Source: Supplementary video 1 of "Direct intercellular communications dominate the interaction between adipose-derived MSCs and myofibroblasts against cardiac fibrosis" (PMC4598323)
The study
The authors culture mesenchymal stem cells (MSCs) from human adipose tissue with cardiac myofibroblasts (mFBs) derived from rat heart fibroblasts, as an in vitro model of cell therapy for cardiac fibrosis. They compare mixed co-culture with conditioned medium and with co-culture across a gap.

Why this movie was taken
To follow the two cell types live in mixed co-culture. Before imaging, MSCs were labelled with red CellTracker and mFBs with green CellTracker; these dyes mark cell identity and do not report a signalling activity. Single panel, inverted fluorescence microscope, cells in a 5% CO2 chamber. The methods state one picture every 35 min; no clock is visible in the frames supplied and the total duration is not stated. Scale bar 50 µm (less legible in the first frame).

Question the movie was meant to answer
How do the red and green cells behave over time, in shape, position and relation to one another?

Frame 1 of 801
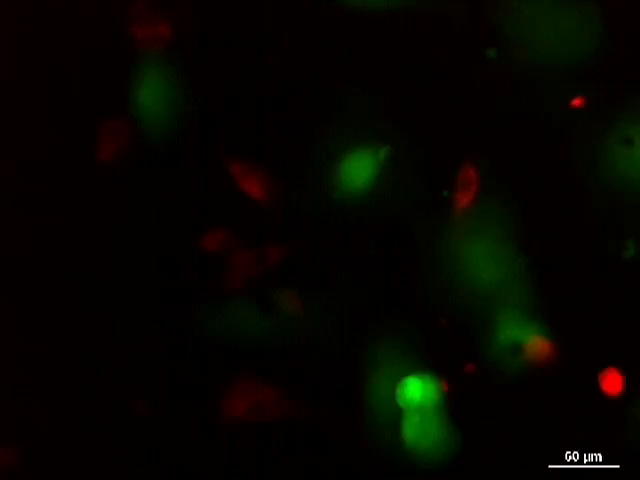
This is a mixed culture of two mesenchymal cell types that can touch. Cardiac myofibroblasts (mFBs) are contractile, matrix-secreting cells that drive scarring in the injured heart; in other work they are typically large and spread, anchored by actin stress fibres and focal adhesions. Adipose-derived MSCs are migratory cells that influence neighbours through secreted factors and, when close enough, through junctions, membrane bridges, vesicle exchange or fusion. Each population carries its own CellTracker, a dye trapped in the cytoplasm and passed to daughter cells, so it records origin rather than activation. Mixing the cells tests what contact adds to soluble signals.

At the start, the populations are sparse, interspersed and still largely distinct. Several mFBs are broad with diffuse label, and even the bright central mFB is only the thick middle of a faint, spread sheet about ten times its area. Two bright, compact mFB bodies abut one another, either rounded cells or a division. Many MSCs are small and spindle-shaped or polygonal, so they have attached; one very bright, round MSC is probably loosely attached, mitotic or dying. One MSC tip meets a large mFB. Another rounded MSC seems to overlap an mFB's edge, but the mFB image is displaced about 16 µm from the MSC image; once aligned, this MSC fills a dark gap in the mFB's own dye. It could be engulfed, or lodged on or under the mFB, and a single frame cannot separate these.

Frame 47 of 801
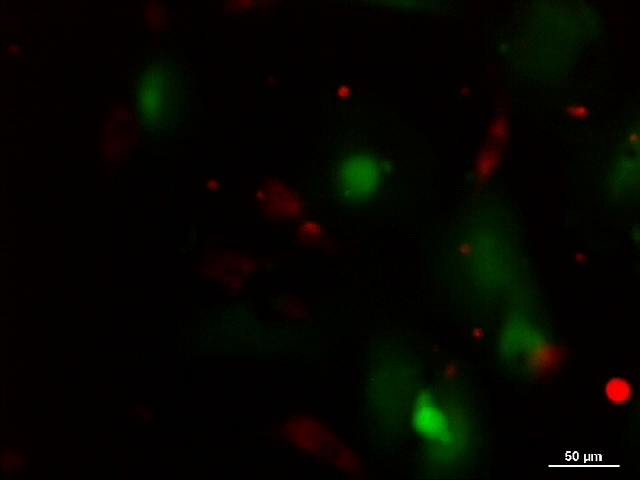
The MSCs are the mobile partner, while most mFBs hold their ground. A lower MSC has travelled roughly 55 µm and narrowed into a spindle, and the MSC touching the large mFB has stretched into a long bipolar form; its body has moved away, but a thin tip still points at that mFB. This suggests actin-driven protrusion with rear retraction. Only three distinct images span the interval, 35 min apart, so paths between them are unseen.

The bright mFB pair has reshaped through lobes into one irregular mass, arguing against a simple division; blebbing, contraction or stacked cells remain possible. The thick centre of the central mFB has rounded and lost most of its short process, but its faint sheet stays spread around it, so the cell is still attached and has only gathered its bulk.

More MSC-labelled particles a few micrometres across have appeared, some over mFBs. They are too large for typical exosomes and are probably shed fragments or apoptotic bodies; uptake is not shown. The paired MSC stays with its mFB. The shrinking dye overlap comes from the displaced mFB image; aligned, the MSC still fits a gap in the mFB's dye, which fits a separate body lying in or against the mFB rather than mixing cytoplasm.

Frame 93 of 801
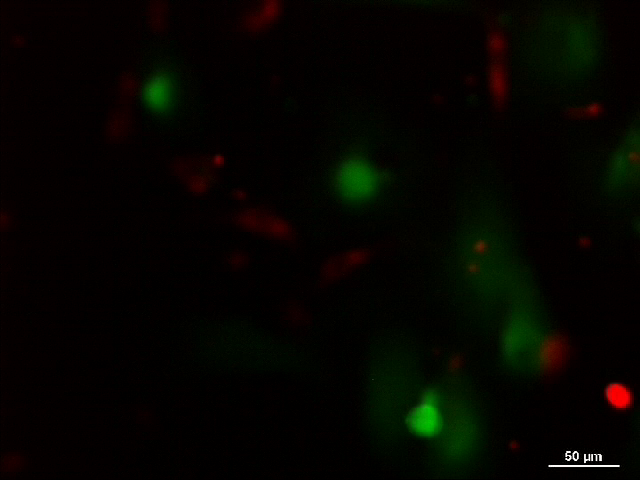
The MSCs keep moving through the culture while the mFB layer stays largely in place, so most encounters between the two remain brief or partial. The bipolar MSC beside the large mFB has moved about 50 µm away and its labelled tip no longer points back at it. It travels along its long axis and leaves no bridge that its dye reveals. Two central MSCs that touched have separated into spindles, probably by polarised protrusion and rear release, and the lower MSC has left the field. Another MSC has lengthened beside the upper-left mFB, whose bright centre has become more compact inside a fainter margin.

The paired MSC and mFB seem to be moving side by side only because the mFB image is displaced; aligned, the MSC stays within the mFB's outline in a patch poor in mFB dye. That favours engulfment or close stacking over fusion, which should mix the two cytoplasms. Two MSC-derived particles stay over the large mFB and shift together while other particles vanish, so they are probably bound to it or taken up; depth is unresolved.

The bright mFB mass has become a ball with a small lobe above unchanged spread mFBs, suggesting a poorly attached, possibly blebbing cell.

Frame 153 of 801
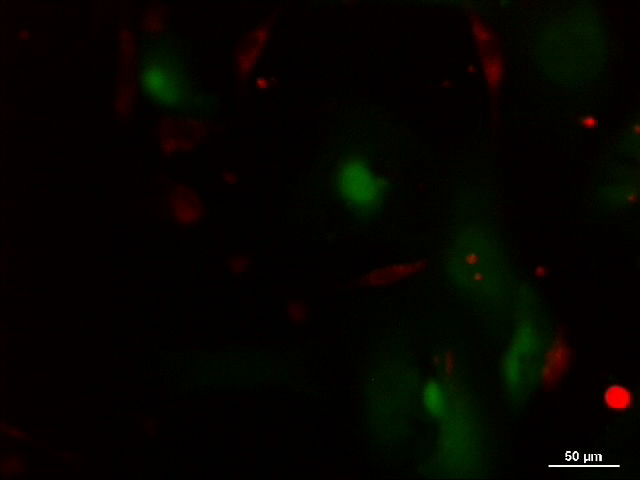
Both populations are remodelling their adhesions, but the MSCs still cover far more ground. One central MSC has narrowed into a spindle and moved about 35 µm to the large mFB. Its labelled body stops short, yet phase contrast of this field at the end of the interval shows a fine process running from its tip, some 60 µm onward, into the seam between the central and large mFBs, so this MSC has made contact through a thread too thin to show much dye. A second MSC has travelled almost 60 µm the other way and shortened, probably by retracting its rear. The upper-left mFB extends a broad process, suggesting it is respreading, while MSCs lie close on two sides. Phase contrast also shows the MSC beneath it reaching a long, thin process to the border of the central mFB.

The paired MSC lengthens in parallel with its mFB and, once the dye images are aligned, still lies inside the mFB's outline without dye mixing. Both MSC-derived particles remain over the large mFB but shift relative to one another, which fits either surface-bound or internalised material.

The bright mFB ball and its lobe separate into two rounded bodies, then only the upper remains. This reopens division or stacked cells, which I discounted earlier. The missing body may have detached, or spread into the neighbouring mFB area, which brightens as it disappears.

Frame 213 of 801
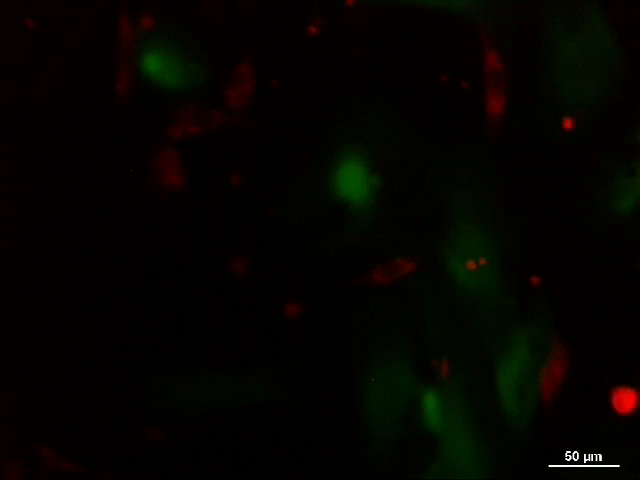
The MSCs are now regrouping near the upper-left mFB while keeping thin contacts with the mFBs. One moves about 25 µm up from below, another comes down a similar distance from above and shortens, and the MSC beneath the mFB extends a process that reaches, or nearly reaches, the descending cell. Phase contrast shows that same MSC also holding a long, dye-poor process, which forks, against the border of the central mFB. It is probing both cell types at once.

The spindle MSC beside the large mFB keeps its front in place while its labelled rear pulls in, leaving a shorter, broader body. In phase contrast its fine forward process still lies in the seam between two mFBs and a thin rear process also persists, so the cell is held at both ends while its bulk gathers, probably under actomyosin tension. It is tethered rather than simply stalled.

Over the large mFB, the two MSC-derived particles draw closer, from about 13 to 8 µm, and turn about each other while the host stays put. Intracellular transport could do this, but so could movement on its surface.

The paired mFB broadens, probably flattening, with the MSC still nested within its outline once the images are aligned. The bright round MSC still has not spread.

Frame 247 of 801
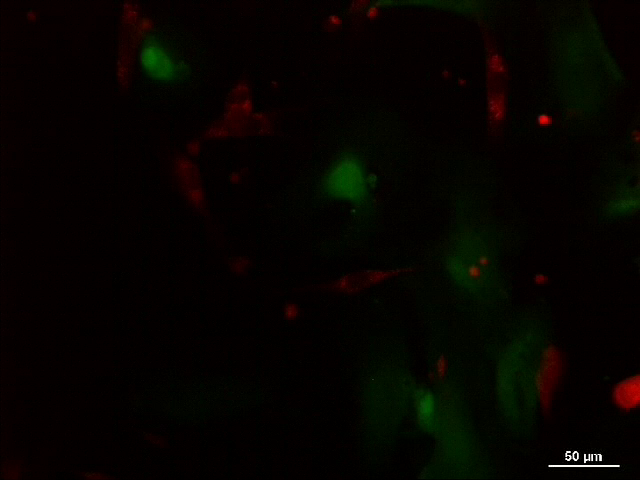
The MSCs bridge both populations: they abut one another while their thin processes keep hold of mFBs. The spindle MSC near the large mFB first lengthens away from it with its near end almost fixed, then its body moves back about 20–25 µm, leaving a thin tip pointing at the mFB. Phase contrast shows that tip continuing as a fine process over the seam between the central and large mFBs, unchanged in place since the body was closer. So the body slides along an anchored thread while actin protrusion probably drives the opposite end. Contact has lasted hours, though whether the thread signals, guides or merely lags as a tail is unknown.

The MSC beneath the upper-left mFB shifts toward the descending MSC, and the two abut as one lobed group; in phase contrast, two prongs from this group reach the edge of the central mFB's thin sheet. The MSC below them stretches into a spindle whose upper end nearly reaches them.

The upper-left mFB draws in its broad process to a small lobe, so the respreading I proposed was transient. The paired MSC stays within its mFB's outline. The two MSC-derived particles shift only a few micrometres and remain over their mFB. The bright round MSC becomes less circular but has not clearly spread.

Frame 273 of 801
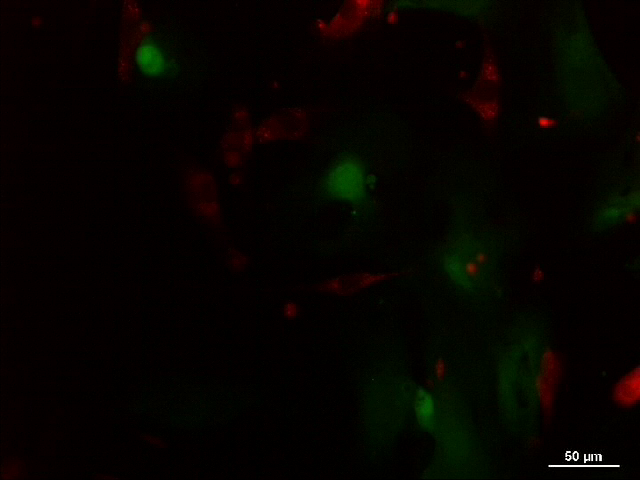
The MSCs' grouping proves loose, and one of them now meets an mFB. The abutting pair below the upper-left mFB has resolved into two broad cells facing each other across a narrow labelled gap. One has carried its body along its earlier prongs toward the central mFB. Its dye stops short of that cell's bright centre, but phase contrast shows its front meeting the edge of the mFB's faint, wide sheet. The other lies vertically and reaches down toward an MSC-derived particle. Contact inhibition of locomotion, in which touching cells repolarise apart, would fit the parting, but so would random turning. The spindle MSC below them has shifted about 10 µm and broadened, and its upper tip no longer approaches the pair.

The upper-right MSC turns from a spindle into a triangle by pushing out a side process, probably actin-driven and possibly a change of direction. Another MSC moves into view from above, near the upper mFB. These changes come in one 35-min step, so speeds within it are unresolved.

The mFBs largely hold position. The spindle MSC beside the large mFB keeps its fine process in the seam between two mFBs. The paired MSC stays nested in its mFB, and the two particles remain over theirs.

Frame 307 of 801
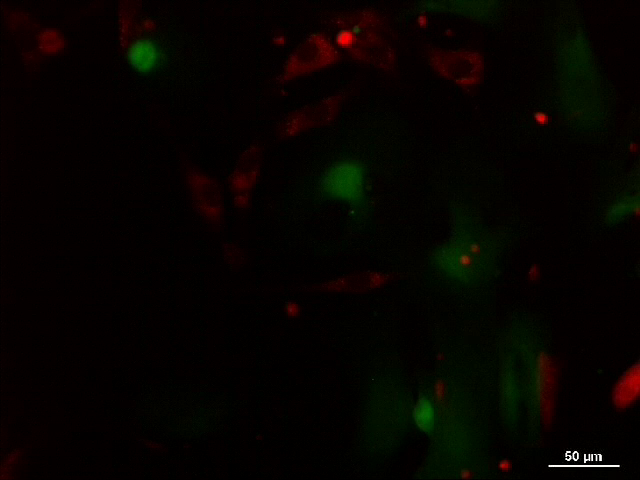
The MSCs are exchanging neighbours: the loosely grouped cells part while others gather near the top. The upper-right MSC moves about 20–25 µm toward the side where it had pushed out a process, then broadens, so that process was probably a new actin-driven front. Two broad MSCs move down from above, with a bright round MSC-labelled body, perhaps a weakly attached cell or debris, travelling with them.

In the former pair, one MSC slides about 25 µm down beside the spindle-shaped MSC. The other swings up along the border of the central mFB's sheet toward the newcomers, so its contact with that mFB was brief and steered it no further in. Repolarisation after contact fits, but so does random turning. The bright round MSC at the edge elongates into an oblique body, so it was probably slow to attach rather than dying.

The mFBs stay near their places. The bright centre of the upper-left mFB loses its lobe and rounds, and phase contrast shows it raised and refractile over a still-spread thin margin, so the cell has lifted its bulk without letting go. The large mFB broadens, and its two MSC-derived particles shift about 6 µm with it at nearly constant spacing, which supports attachment or uptake. The paired MSC stays within its mFB. The spindle MSC still holds its fine process between the central and large mFBs.

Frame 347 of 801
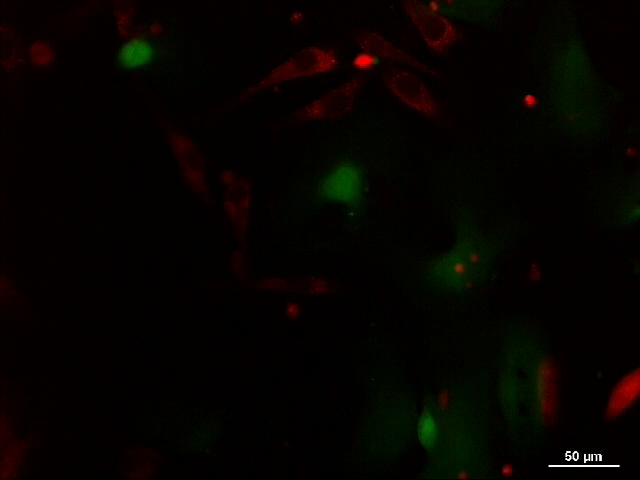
The MSCs polarise and fan apart around the bright MSC-labelled body while one releases a long-held mFB. Lower down, the spindle MSC migrates a further 40 µm or so away from the large mFB, in two steps. Phase contrast shows its fine process still in the seam between the mFBs after the first step and gone after the second, ending a contact of at least five hours. The release follows sustained stretching, so tension on the adhesion is a likely cause. A second MSC extends down until their ends nearly meet.

Near the top, a cell beside the bright body stretches into a spindle with a long tail, and what looked like one broad MSC gives way to two slender ones. These are probably cells that had overlapped, since no mitotic rounding is seen. The upper-right MSC apparently backs away about 30 µm. Repolarisation after crowding would fit.

The large mFB's bright centre develops a concave side, while its faint sheet stays spread, probably through uneven tension on its thick middle. Its two particles travel with it, and a fainter third appears nearby, supporting attachment or uptake. A speck of mFB label moves with the MSC group, but once the images are aligned it lies apart from the bright body. The paired MSC fits closely into a narrow gap in its mFB's dye.

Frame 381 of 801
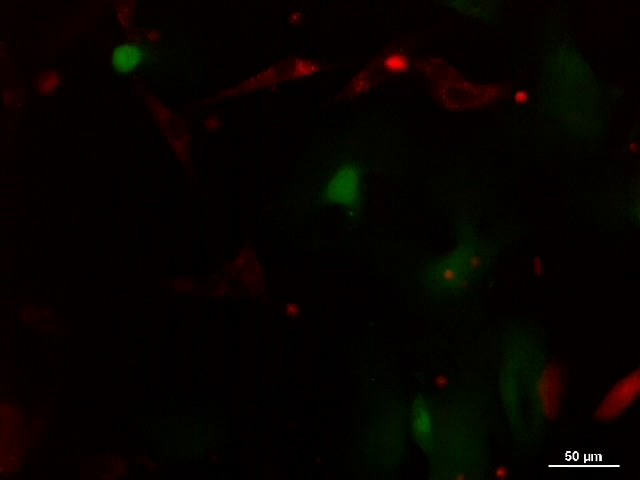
The MSCs keep migrating, and one anchors a process at an mFB. The lower spindle MSC runs on away from the large mFB, meets the vertical MSC's lower end and apparently passes it, about 60 µm in all, as that partner shortens into a triangle. Identities are uncertain where they overlap, but crossing over or under fits better than the repolarisation I suggested earlier. A round MSC-labelled body at the vertical cell's rear is left behind, then drifts off, so it was probably loosely attached.

Near the top, two slender MSCs shift together and abut in one curved outline, the leading one extending toward a bright round MSC-labelled body. The speck of mFB label is lost from view.

The MSC below the upper-left mFB moves about 25 µm toward it. Its body stays clear, but phase contrast shows its thin leading process already reaching beside or beneath that mFB's raised centre, so contact precedes the body. That mFB's centre rounds further. On the large mFB, the two particles separate from about 13 to 21 µm, so they are not fixed to one structure; uptake remains unproven. The paired MSC remains inside its mFB's outline, again in the gap in mFB dye.

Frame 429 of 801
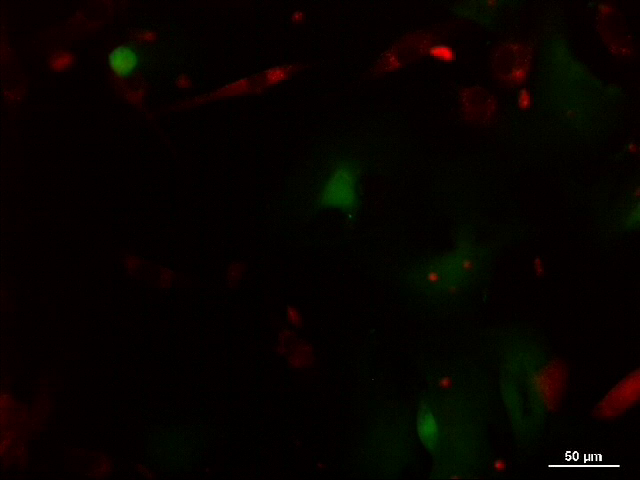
The MSCs part from one another again, and one carries its body to the mFB that its process had already reached. Near the top, the abutting MSCs resolve into two separate, compact cells that move apart in two steps to about 35 µm between centres. They probably released their adhesion and rounded in, though simple uncrossing of overlapped cells is also possible. The bright MSC-labelled body shifts about 30 µm along with its neighbouring MSC, suggesting it is attached to that cell.

The MSC below the upper-left mFB climbs about 40 µm to its edge, trailing a thin tail, which suggests rear retraction lagging behind. They touch or overlap, yet the mFB's centre stays round and the dyes stay distinct.

Lower down, the crossing MSCs separate. One moves about 60 µm past an MSC-derived particle. The small labelled body left between them is not a new fragment: an MSC-derived particle has sat at this spot since before the cells arrived, and their bodies had covered it. That fits passing rather than lasting adhesion.

The large mFB's two particles shift about 6–11 µm with it while spreading to 25 µm apart, so uptake is still unproven. The paired MSC stays nested in its mFB.

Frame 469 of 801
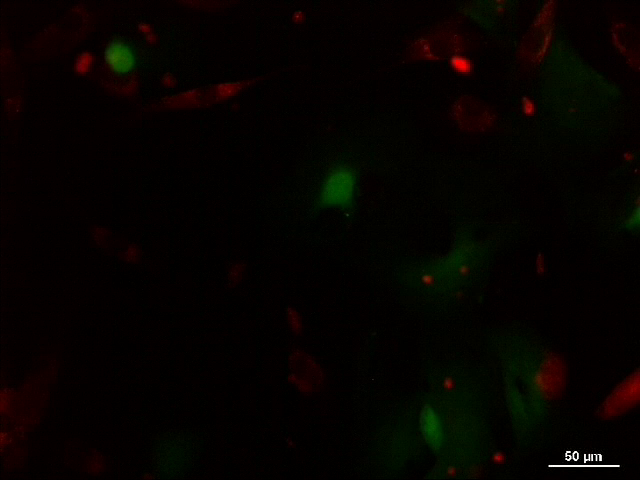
The MSCs migrate mainly by carrying their bodies along processes already laid down. The spindle MSC near the upper-left mFB shows this best: its body moves about 35 µm toward that mFB while its leading tip advances little, leaving a thin tail behind. This is probably actomyosin pulling the cell forward between anchored ends. The MSC already at that mFB's edge has lost its trailing tail, which supports the lagging rear retraction proposed earlier. The mFB's centre stays round and raised over its thin margin.

Near the top, one compact MSC stretches early into a spindle along the upper mFB's edge and moves farther from its former partner, so its rounding was temporary. Contact guidance along the mFB is possible. The bright MSC-labelled body again travels with its neighbouring MSC, supporting attachment.

The faint MSC on the left moves on about 30 µm, leaving the old stationary particle behind; phase contrast shows a fine trailing process still reaching toward that particle. The mFBs hold position; the large one's two particles shift slightly together at unchanged spacing. The paired MSC remains within its mFB's outline, without wider dye mixing.

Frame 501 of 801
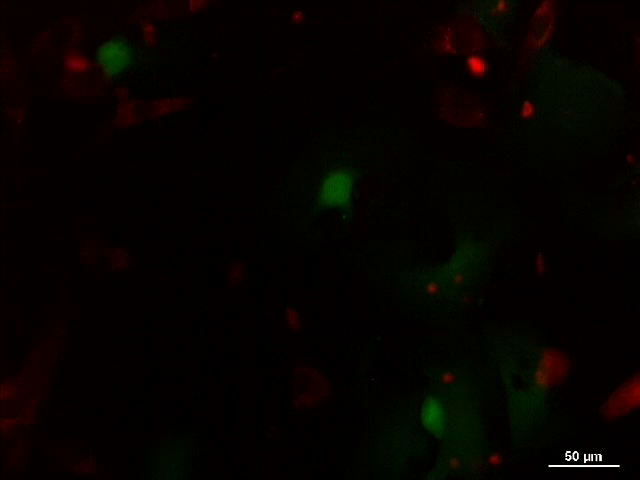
An MSC divides. The faint spindle MSC at left draws in to a single compact body at the first step, and by the second two smaller bodies of similar brightness lie side by side, about 20 µm apart. Phase contrast shows the rounded, bright-edged cell and then the two halves, as expected for mitotic rounding and cytokinesis. Its dye is shared between daughters, so both can still be traced as MSCs, each dimmer than before.

The spindle MSC near the upper-left mFB moves its body about 30 µm further as its labelled tail shortens by about 65 µm, leaving a broader cell below that mFB. Phase contrast shows that a fine thread still stretches back along the old path, so the cytoplasm drains forward before the rear adhesion lets go. A small MSC-labelled body shifts the same way, perhaps attached. The mFB stays compact, with no visible dye transfer.

Near the top, the upper MSC draws in its side process and becomes compact; the bright body shifts about 11 µm with it, again supporting attachment.

The large mFB's centre deepens its concave edge, and its two particles come closer, from 26 to 20 µm, so uptake remains unproven. The compact mFB body over the lower spread mFBs becomes plumper, perhaps by contraction. The paired MSC, aligned with its mFB, has a small lobe lying in a round dark gap in the mFB's dye, which would fit a vacuole or a snug overlap.

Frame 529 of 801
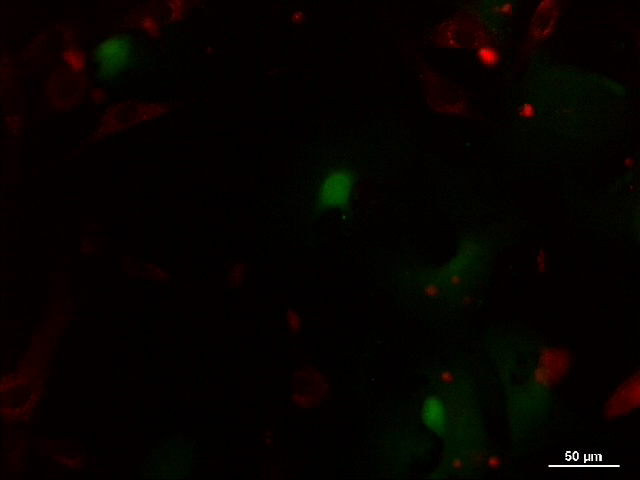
The two daughters of the divided MSC respread and part within one 35-min step. One stretches into a spindle and its centre comes to lie nearly 50 µm from its sister, which reaches the other way as a dim, upright cell. Phase contrast shows both flattening with protrusions, so adhesion and polarity return quickly after division.

The spindle MSC below the upper-left mFB keeps going the same way: its leading end extends about 20 µm while its labelled rear draws in about 15 µm, taking it beneath and past that mFB. A small MSC-labelled body shifts about 17 µm with it, supporting attachment. The MSC at the mFB's edge rounds and backs off roughly 10 µm, with no visible dye handed over. That mFB's centre loses its smooth round outline and, in phase contrast, flattens a little, so its rounding is reversible.

Near the top, the lower compact MSC becomes triangular by extending a process toward the MSC above. The bright body shifts about 11 µm a different way, so it is not fixed to this lower cell.

The mFBs stay put: the large one's particles keep their roughly 19 µm spacing, and the paired MSC stays nested in its mFB. Dark nuclei now stand out in several MSCs, mostly through sharper focus.

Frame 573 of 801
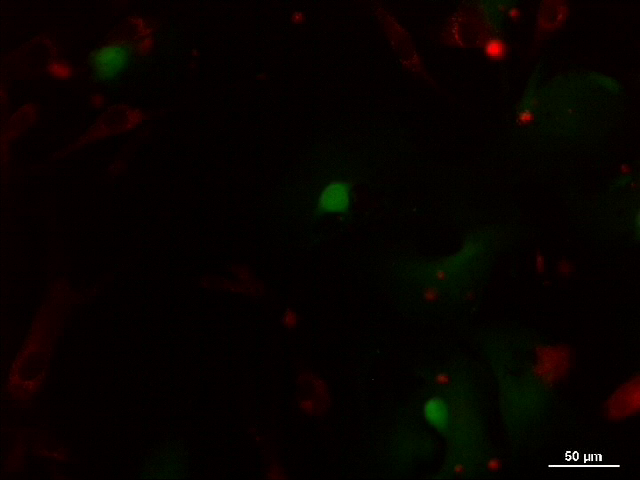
The MSCs near the top complete a polarise-and-depart cycle. The triangular lower cell first narrows and extends away, then carries its body about 45 µm clear, trailing a long thin tail. This fits protrusion at a new front with lagging rear release, possibly prompted by crowding. The bright body stays beside the upper MSC.

The daughters of the divided MSC go separate ways. One moves up about 60 µm toward the spindle MSC below the upper-left mFB. The other travels about 75 µm the opposite way and reaches the old stationary MSC-derived particle, which it begins to cross. They are almost 100 µm apart within about two hours of division, so proliferation here adds migratory cells rather than a colony.

The spindle MSC below the upper-left mFB stretches further past it while its opposite labelled end retracts, continuing its earlier course; its fine rear thread persists in phase contrast. Another MSC now abuts or overlaps this mFB from above without visible dye transfer: partners change, but the mFB stays. The central mFB's bright centre becomes rounder, perhaps through contraction, while its thin sheet stays spread.

On the large mFB, one MSC-derived particle moves about 11 µm while its partner barely shifts. This independent motion could occur inside the cell or on its surface. The paired MSC remains within its mFB's outline.

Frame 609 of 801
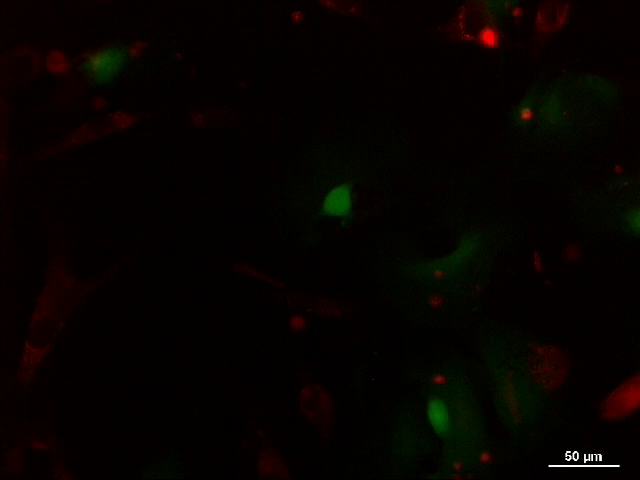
The MSCs keep migrating past the mFBs, including both daughters of the earlier division. The lower daughter stretches toward the large mFB across the old stationary MSC-derived particle, so the long faint spindle in the centre is a cell plus that particle. The upper daughter, still dim, passes below the upper-left mFB and emerges on its far side about 65 µm farther on. Near the top, the departing MSC moves about 45 µm, largely leaving the field and pulling in its trailing tail. The left MSC broadens upward with two processes as its rear narrows, probably by actin-driven protrusion.

At the paired mFB, an elongated, granular patch of MSC dye appears early and persists. It seems to lie within that mFB, but with the images aligned, and in phase contrast, it is a narrow body in the seam between the paired mFB and its neighbour. It may be a thin MSC, a process or a fragment. The nested MSC itself turns coarse and granular while staying inside the mFB's outline. Breakdown of engulfed material in vesicles would fit; sharper focus could contribute, and fusion should have blended the dyes.

The upper mFB withdraws a process, and the compact mFB body lengthens slightly. On the large mFB, the two particles separate from about 17 to 20 µm, leaving uptake unproven.

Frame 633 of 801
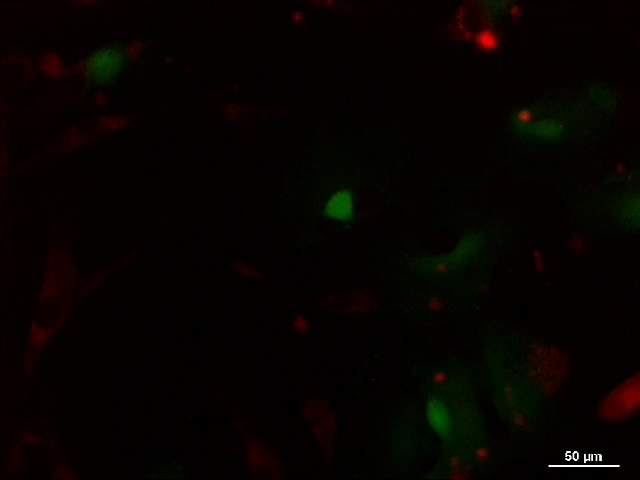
The upper mFB gathers its cytoplasm into a dense, elongated body, leaving a faint margin and a separate patch. Phase contrast shows a raised, bright-edged mass at the same moment, so this is a real thickening of the cell, probably contraction, rather than a focus effect. The MSC-derived particle on its edge barely moves, so it is not carried with the redistributing cytoplasm.

In the centre, the long MSC spindle resolves as the lower daughter cell moves on, leaving behind the small stationary particle that it had crossed, about 40 µm back. The particle has not moved, so it is neither a second cell nor a freshly shed tail. The left MSC lengthens one process by about 20 µm while its body stays put, probably by actin protrusion.

The elongated MSC-labelled patch beside the paired mFB gives way to a few clumps lower in the seam between that mFB and its neighbour. Phase contrast shows a discrete outlined body there, which fits a small cell or fragment sliding between them. The nested MSC material stays inside the mFB's outline and remains granular. The large mFB's particles separate from about 20 to 27 µm. These changes come in one 35-min step.

